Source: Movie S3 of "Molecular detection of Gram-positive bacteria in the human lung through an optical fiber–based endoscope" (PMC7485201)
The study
The authors made Merocy-Van, a vancomycin joined to an environment-sensitive merocyanine dye, designed to bind Gram-positive bacteria and fluoresce in hydrophobic surroundings without washing. They test it with a fibre device that both delivers probe and images.

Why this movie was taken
It is the third of three donor lungs, explanted and ventilated. S. aureus was instilled into the lower lobe; control lobes received P. aeruginosa (Gram-negative) or saline (which one is shown here is not stated). After 60 min the fibre was passed into the alveolar space. Top panel: control lobe; bottom panel: S. aureus lobe. Each tilted square is the imaging fibre's field (diagonal 450 µm). Green: tissue autofluorescence; red: activated Merocy-Van, overlaid. 1 µM probe was given in five 100 µL doses; printed labels run from Baseline to + 100 uL (500 uL total). Captured at 8 frames per second, 50 ms exposure; no clock or scale bar is visible in the frames supplied.

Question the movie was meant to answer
How do the red and green signals behave in each lobe as the probe is delivered, and do the two lobes differ?

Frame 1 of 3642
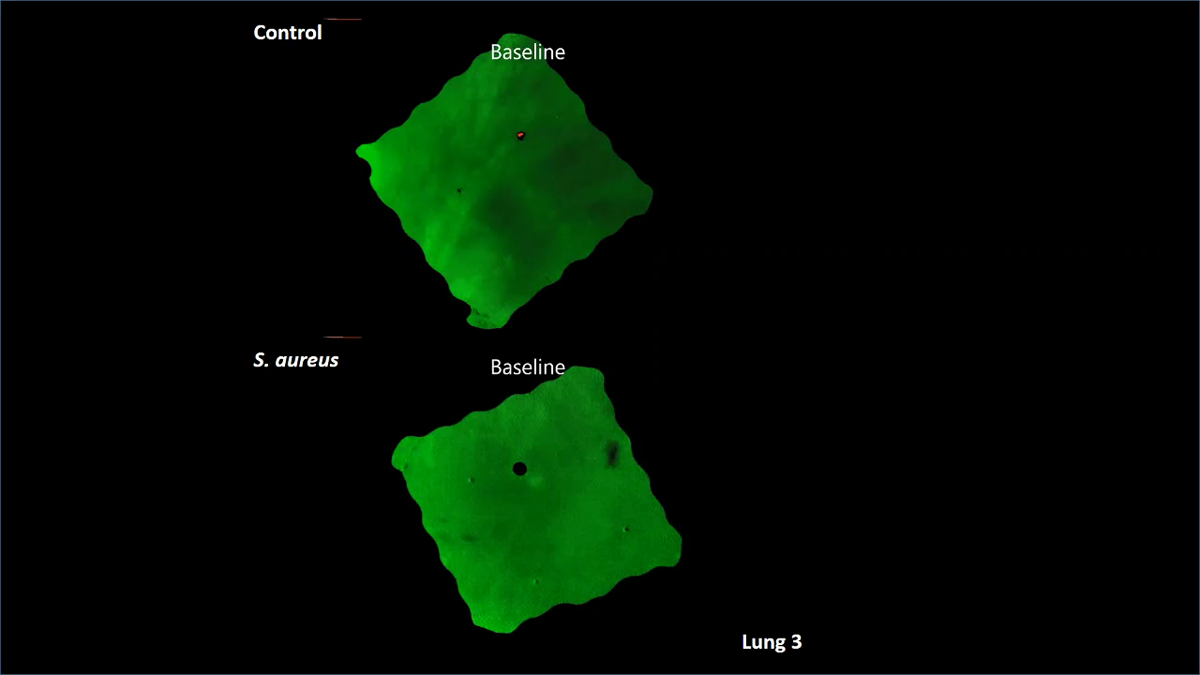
The system is human distal lung, kept ventilated outside the body, with a fibre tip in the alveolar space of each lobe. Alveolar walls are thin sheets of epithelium and capillaries held by elastin and collagen, and in lung generally these fibres, elastin above all, supply most of the autofluorescence. Ventilation stretches the walls and can move them past the tip.

The experiment asks whether Merocy-Van can find S. aureus here. Vancomycin binds the D-Ala-D-Ala ends of peptidoglycan precursors, exposed in Gram-positive walls but shielded by the outer membrane of Gram-negatives. The merocyanine is dim in water and should brighten once held in a hydrophobic setting, so bound bacteria should appear as small points. Host membranes or surfactant could also activate some dye.

At baseline, both lobes give only tissue autofluorescence. The control shows faint broad bands, probably out-of-focus elastic tissue, while the S. aureus lobe is more even, with no clear strands, perhaps because fluid or poor wall contact blurs them. The instilled bacteria are not visible without probe. The one spot in the probe channel lies in the control lobe before any dose, so it cannot be Merocy-Van binding and is probably background or a fibre defect, as the sharp dark holes may be.

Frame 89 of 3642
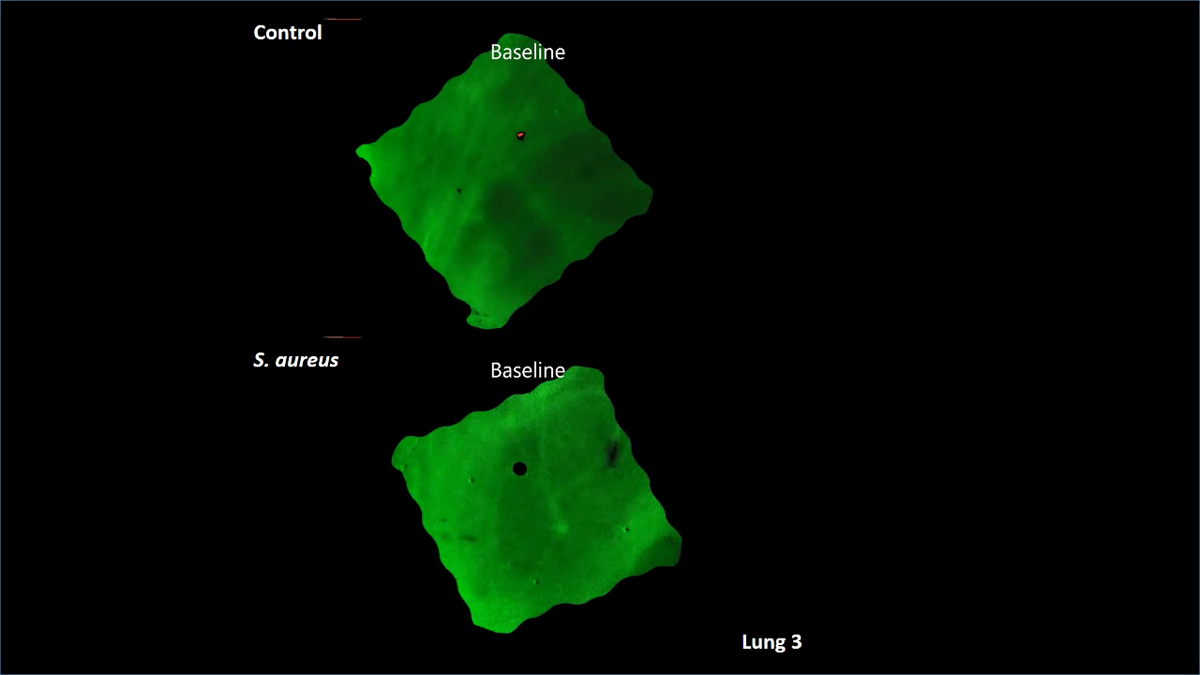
The wall in the S. aureus lobe slides past the fibre and then settles, so the tip now sits against a different part of the alveolar tissue. A small autofluorescent spot travels roughly 80 µm, nearly all in the first third of the interval, then holds its place. A thin strand leading to the spot and dimmer, rounded areas with brighter borders emerge with it. These are probably an elastin-rich wall or septal edge beside airspaces. Ventilation or a small shift of the fibre could cause this; without a return stroke, the frames cannot separate them.

The earlier even look therefore probably reflected tip position or contact, not a lack of elastic tissue. The sharp dark holes stay still as tissue passes, supporting fibre defects. In the control lobe, broad bands and dim patches shift only slightly, and the probe-channel spot stays fixed, again favouring an artefact. Neither lobe gains probe signal, as expected before dosing.

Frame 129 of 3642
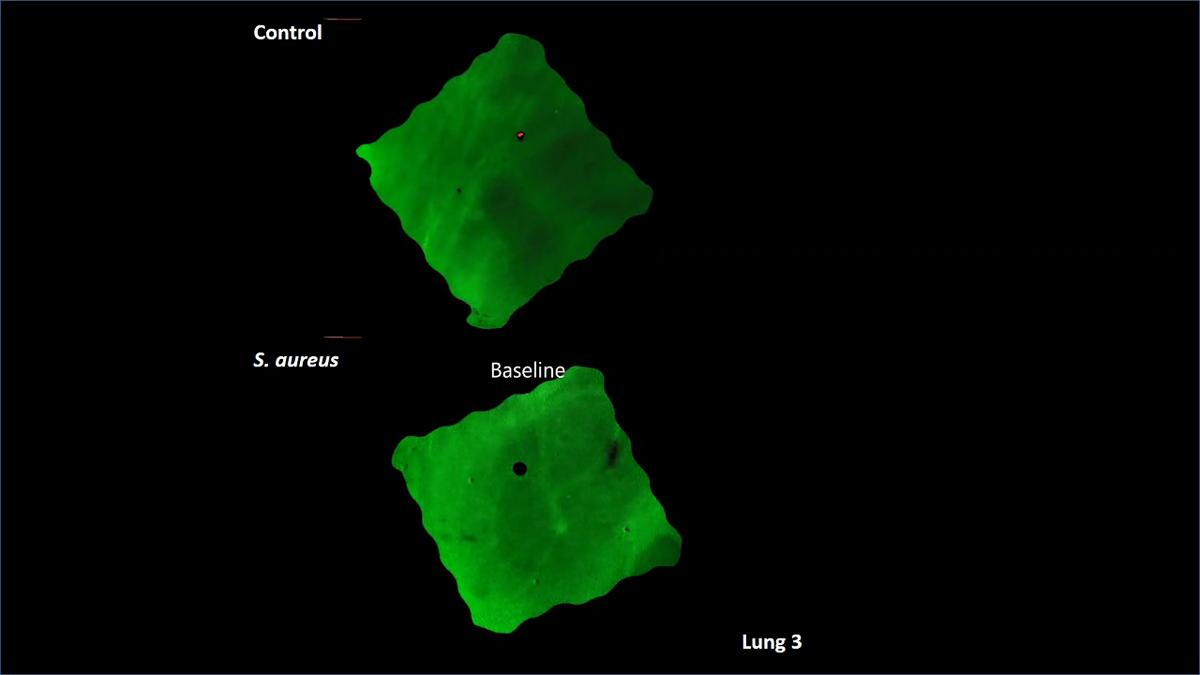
Both lobes stay nearly still, and neither gains probe signal. In the S. aureus lobe, the autofluorescent spot and its strand hold the position they reached earlier, so the wall is resting steadily against the tip. The lack of a return stroke makes a one-off slip of fibre or tissue somewhat more likely than a breath, but the interval may be too short to include a full ventilation cycle.

In the control lobe, the broad elastic bands and dim patches, probably airspace or tissue out of contact with the tip, change only subtly. Its Baseline label disappears late in the interval while the S. aureus lobe keeps its own, so the control recording may be moving toward its first dose. No tissue response marks that change: autofluorescence neither drops nor washes out as it might if 100 µL of fluid had reached the tip. The fixed probe-channel spot is unchanged, so it still reads as background rather than binding.

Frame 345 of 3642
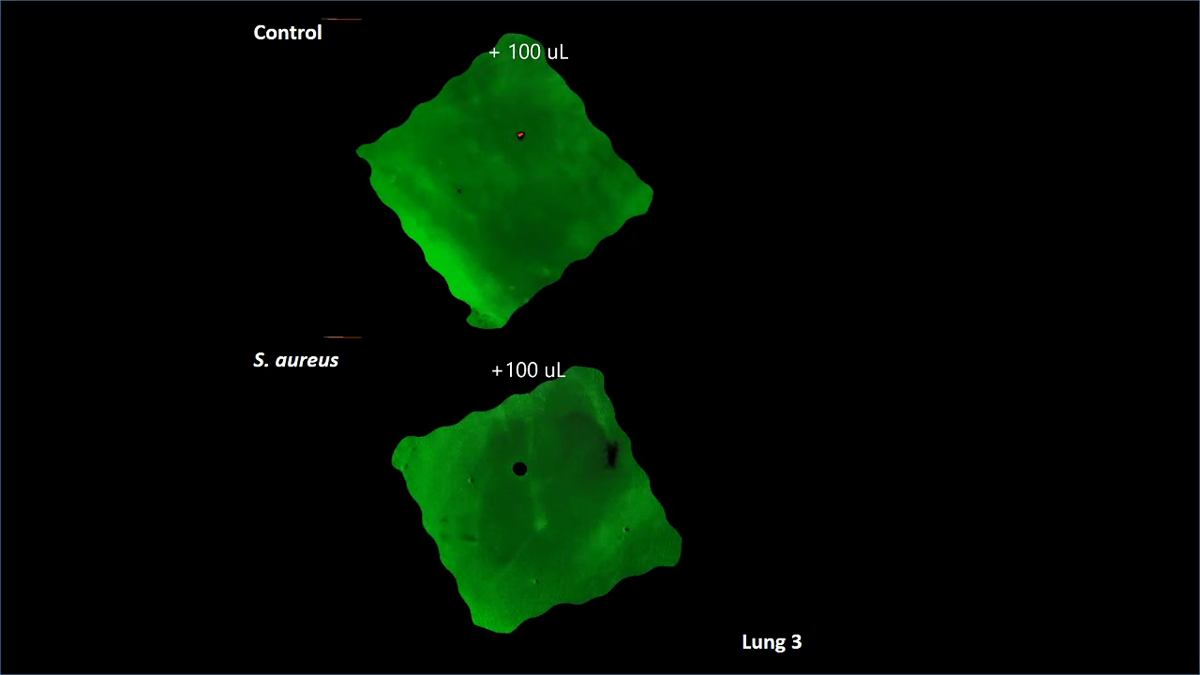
Both lobes are now labelled as having their first 100 µL of Merocy-Van, but neither shows new dye activation. Either little probe has reached bacteria near the tip, or too few bound molecules have accumulated to exceed background. The control's probe-channel spot is unchanged.

In the S. aureus lobe, the elastin-rich strand and its spot slide roughly 90 µm, tissue autofluorescence briefly vanishes, then the same strand reappears and moves most of the way back. The wall has therefore probably lifted off the tip and returned, either with a breath or pushed by the fluid; quenching is unlikely given the quick recovery. This return stroke weakens my earlier lean toward a one-off slip. Rounded dim areas beside the strand, probably airspaces, stand out more clearly afterwards.

In the control, the tissue pattern changes in a single step after the Baseline label clears and before the dose label appears, brightening along one margin, then varies only modestly. A step this abrupt, in the gap between labels, is most likely a switch between recordings that shows a different area, not a tissue response to probe.

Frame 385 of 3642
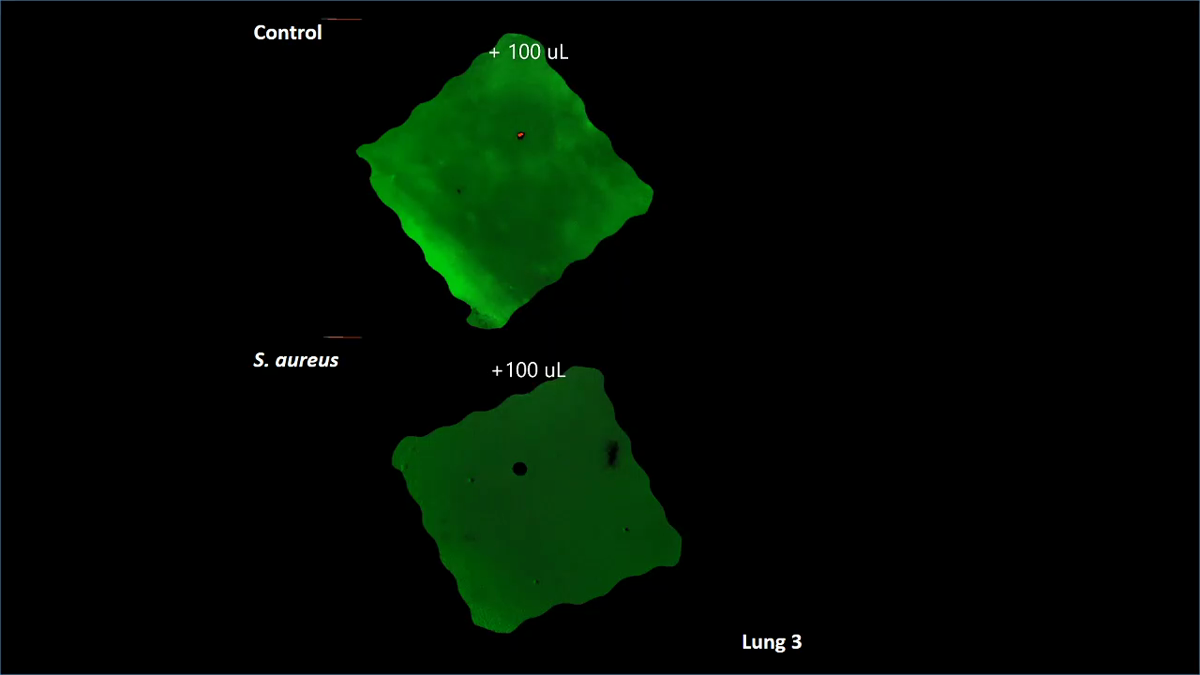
The alveolar wall in the S. aureus lobe probably loses contact with the tip again and comes back without settling against it. Its elastin-rich strand and spot drift only a little, then all tissue autofluorescence disappears for less than a second, if the movie plays at about 30 frames per second. It returns first faintly at the margins, then as a dim, even glow without strand or airspace outlines. A tip facing open airspace would collect almost nothing; tissue slightly beyond focus, or seen through fluid, would give this blur. The repeated loss fits ventilation better than a single slip, though a pulse of instilled probe or an interruption in illumination could also do it.

The dark holes return in the same places, supporting fibre defects. No Merocy-Van points appear, but bacteria could be missed while contact is poor. The control wall stays in contact with only modest changes in autofluorescence, and its fixed probe-channel spot is unchanged.

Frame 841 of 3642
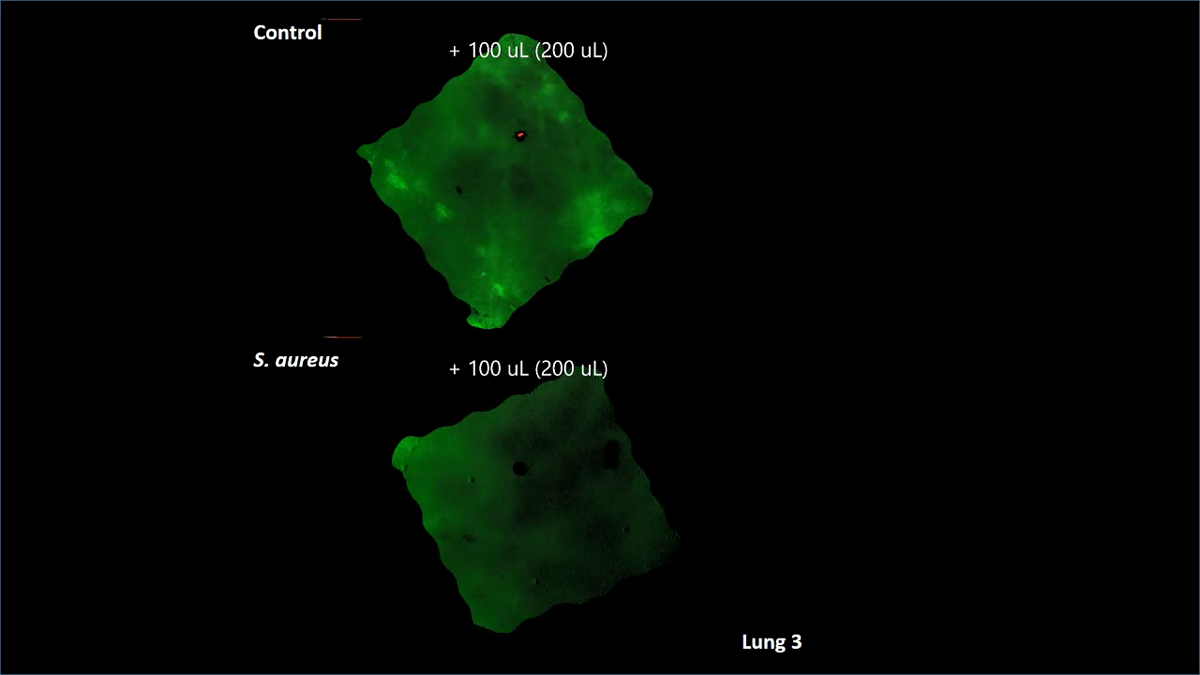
The alveolar wall in the S. aureus lobe first resettles against the tip: its strand, spot and rounded airspace outlines return and hold roughly in place. The earlier blank glow was therefore a loss of contact, not a change of tissue. The wall then blurs and dims, and a sharp-edged round void about 65 µm across drifts through. The 200 µL recording then opens on a much larger void, about 300 µm wide, with smaller round ones beside it and brightly autofluorescent tissue around them. These are probably air bubbles in fluid; open alveoli are the alternative, but the range of sizes favours bubbles. Tissue and voids then blur together, and the lobe ends dim, with little wall near focus.

The control lobe's broad bands give way in one step to coarse, bright patches that largely persist, probably elastin-rich tissue newly against the tip. In both lobes the large change falls after the old label clears and before the 200 µL label appears, so it is probably a switch between recordings, perhaps with the fibre resettled, and not a tissue response to the dose. The later blurring comes well after the switch and could be ventilation. No Merocy-Van points appear in either lobe, but poor contact limits detection in the infected one.

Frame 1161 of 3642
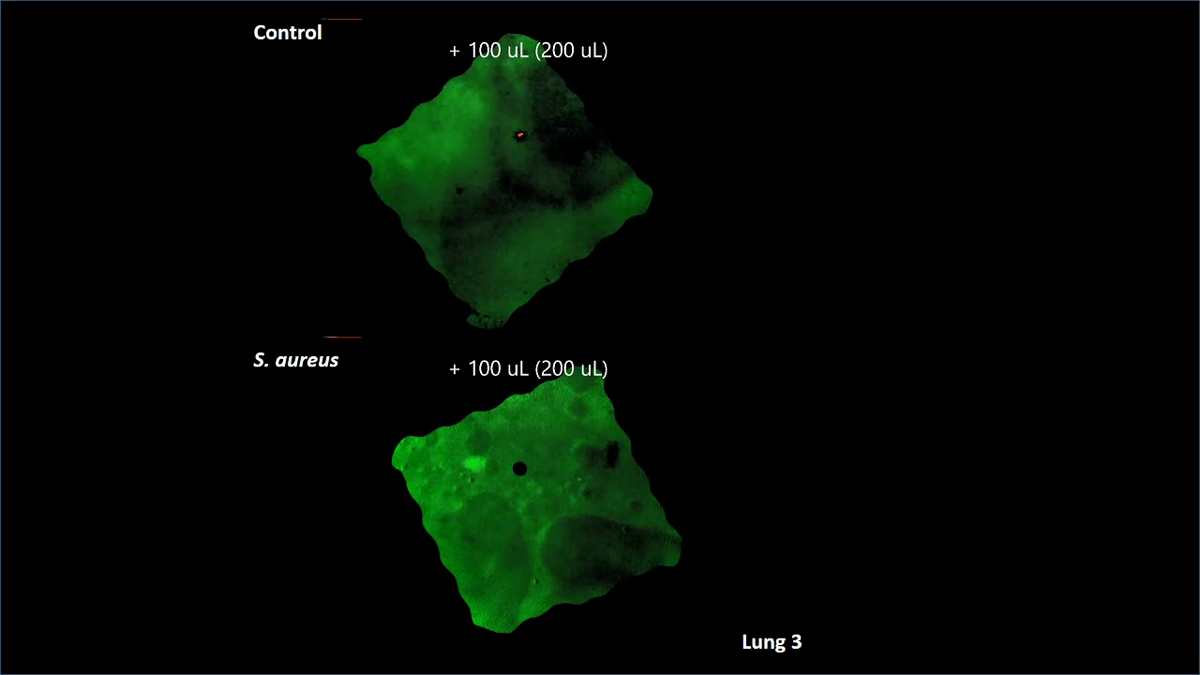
The alveolar tissue in the S. aureus lobe meets the fibre, lifts away once more and then settles, while the control wall loses contact. The infected lobe starts dim, then the bright curved rim of a large void sharpens and sweeps across the field. Everything blurs again about 145 movie frames after the previous blur. At about 30 frames per second that is near 5 s, one breath at the 12 per minute used for other ventilated human lungs (PMC9951616), so breathing is a likely cause.

Autofluorescence then returns strongly with rounded, sharply bordered dim areas from about 30 to 200 µm across, which hold nearly still for about another breath. The larger ones fit airspaces and the smaller ones trapped bubbles, though all could be bubbles held in fluid. Between them lie a compact bright clump, perhaps elastin or a cluster of autofluorescent macrophages, and fine granules. A few granules may carry weak Merocy-Van signal, but they are too faint to call bacteria. The lobe's brightening reports tissue contact, not probe binding.

The control's elastic patches persist at first, then break into dark gaps and a diffuse glow as tissue probably lifts from the tip, without a new dose label. Its fixed probe-channel spot is unchanged.

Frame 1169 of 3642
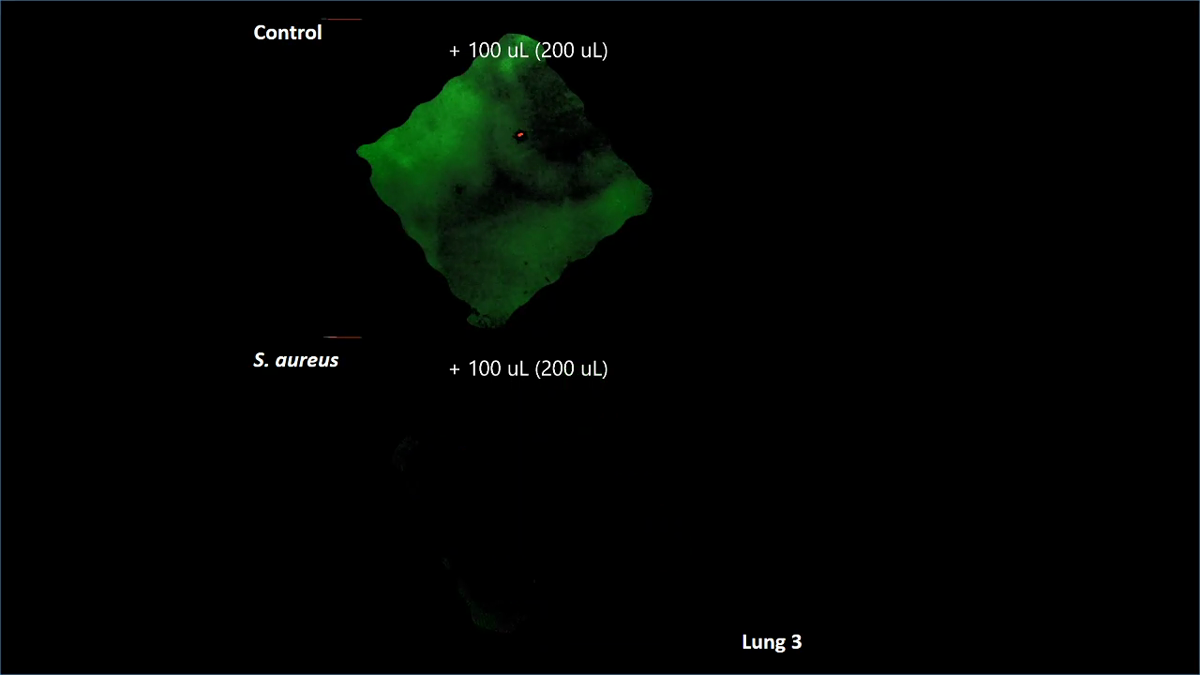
The alveolar tissue in the S. aureus lobe abruptly stops returning signal: within about a quarter of a second, at 30 movie frames per second, its airspace outlines, bright clump and granules all vanish, leaving only a trace of autofluorescence at two margins. The tissue has probably parted from the tip, leaving air or clear fluid in front of it. Bleaching or quenching by the probe would be unlikely to erase everything this fast, though interrupted illumination could.

The stillness before this lasted only a little longer than one breath, so it does not count against ventilation; it shows only that not every breath breaks contact. A fibre movement or fluid pulse remains possible, although the dose label still reads 200 µL.

The granules that might have carried weak Merocy-Van signal disappear with the tissue, so this darkness says nothing about bacterial binding. The control tissue keeps its pattern of glow and dark gaps, brightening modestly on one side, with no new probe-channel points.

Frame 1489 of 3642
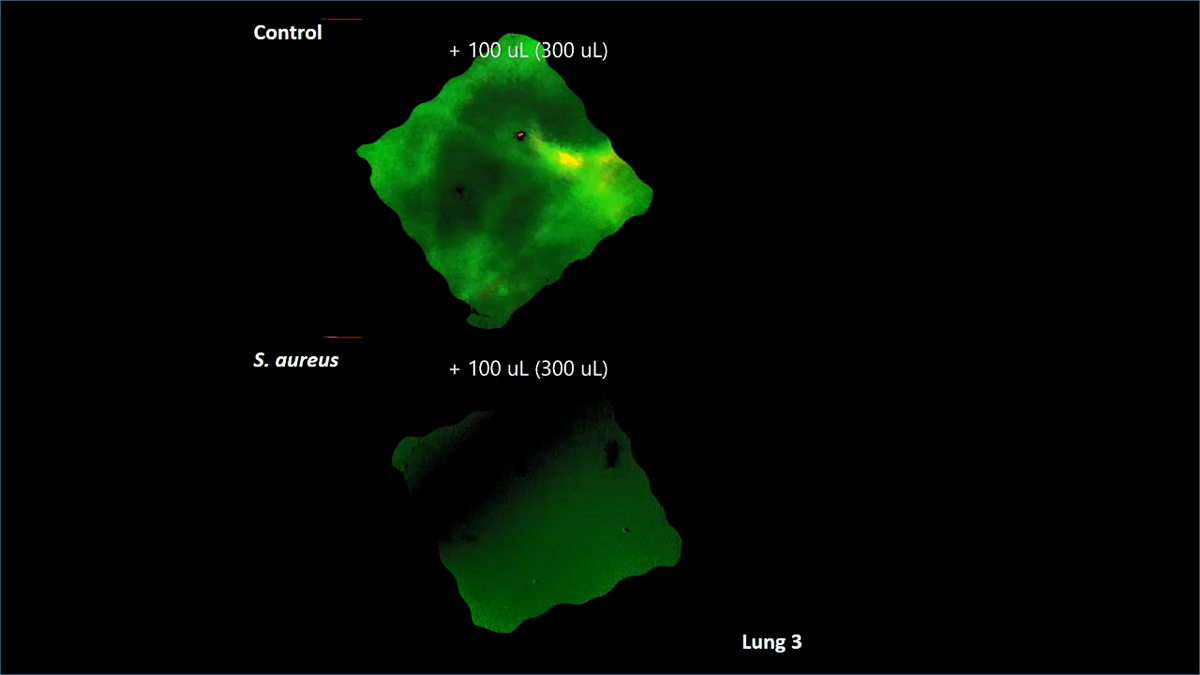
Merocy-Van signal rises clearly for the first time, in both lobes, after the 300 µL labels appear, but not as the small points expected of bound bacteria. In the S. aureus lobe, tissue contact is lost twice and recovers, and the new recording opens with rounded dark discs, probably bubbles, sliding past. Probe signal then spreads smoothly from one side and climbs steadily until it covers the whole field, over roughly 2 s at 30 movie frames per second. At its peak it disappears within about a quarter of a second, while autofluorescence blurs and partly darkens. That ending fits loss of contact better than a bolus washing past or dye unbinding. The dye may be activated by surfactant, lipid or an out-of-focus bacterial cluster. Spill from autofluorescence is unlikely, because the tissue was not unusually bright.

The control's elastic tissue is against the tip in its new recording, then a rounded outline about 130 µm across, probably a bubble or airspace, comes and goes. Probe signal then follows the rim of a dark rounded area and concentrates on a bright strand-like patch, covering only about 6% of the field, with a weaker streak near one margin. Host membranes, mucus or trapped dye probably activate it, although spill is possible here. Probe signal alone therefore does not identify S. aureus, although its extent already differs.

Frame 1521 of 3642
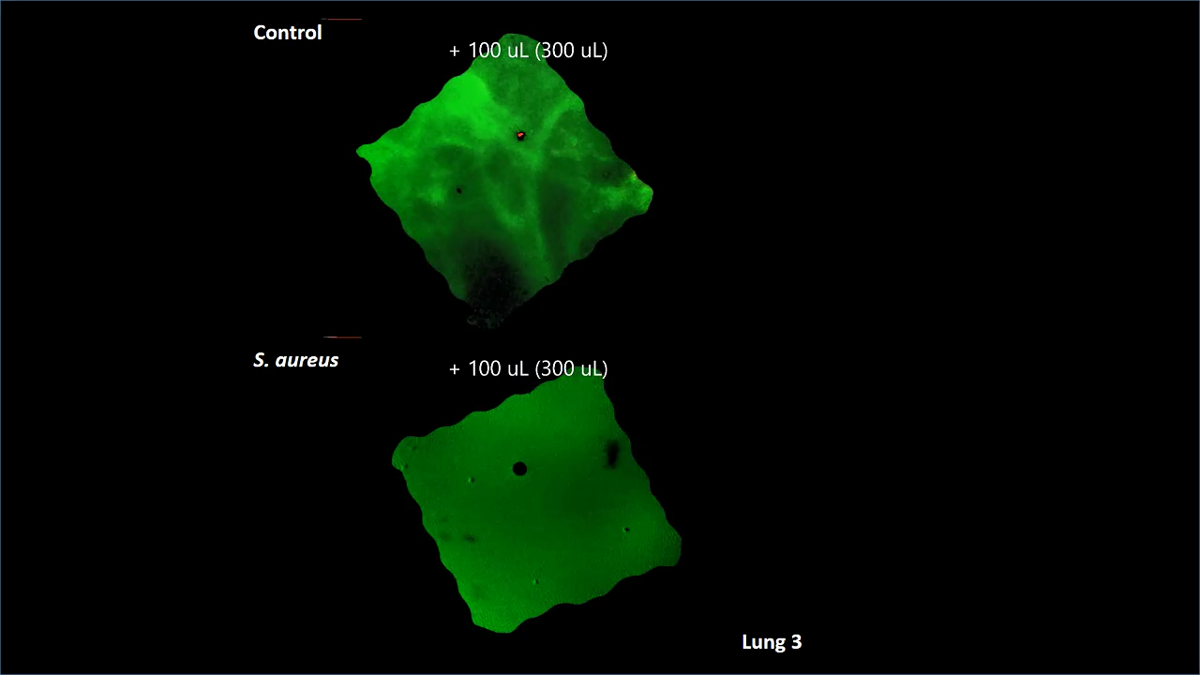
The control lobe's elastic tissue resettles against the tip, and its Merocy-Van signal moves with it. Thin branching strands, probably elastin-rich septa or folds, sharpen and then hold, with rounded dimmer areas between them, while a dark gap widens at one corner where tissue probably lifts away. The probe-rich strand breaks into patches and small spots that drift toward the margin, leaving only a trace. This supports dye held on tissue, mucus or debris leaving view or focus, rather than washout. Spots in a control lobe show that small size alone cannot identify S. aureus, although spill remains possible.

In the S. aureus lobe, the remaining autofluorescence vanishes, returns faintly at one margin, then fills the field, all within about 1 s at 30 movie frames per second. This even, textureless glow suggests fluid or out-of-focus tissue covering the tip again. The round void is the fixed defect present since baseline. No bacterial points or diffuse probe signal accompany the glow, so autofluorescence alone does not produce probe signal. Dye-bearing material is absent from this contact, but may still lie nearby.

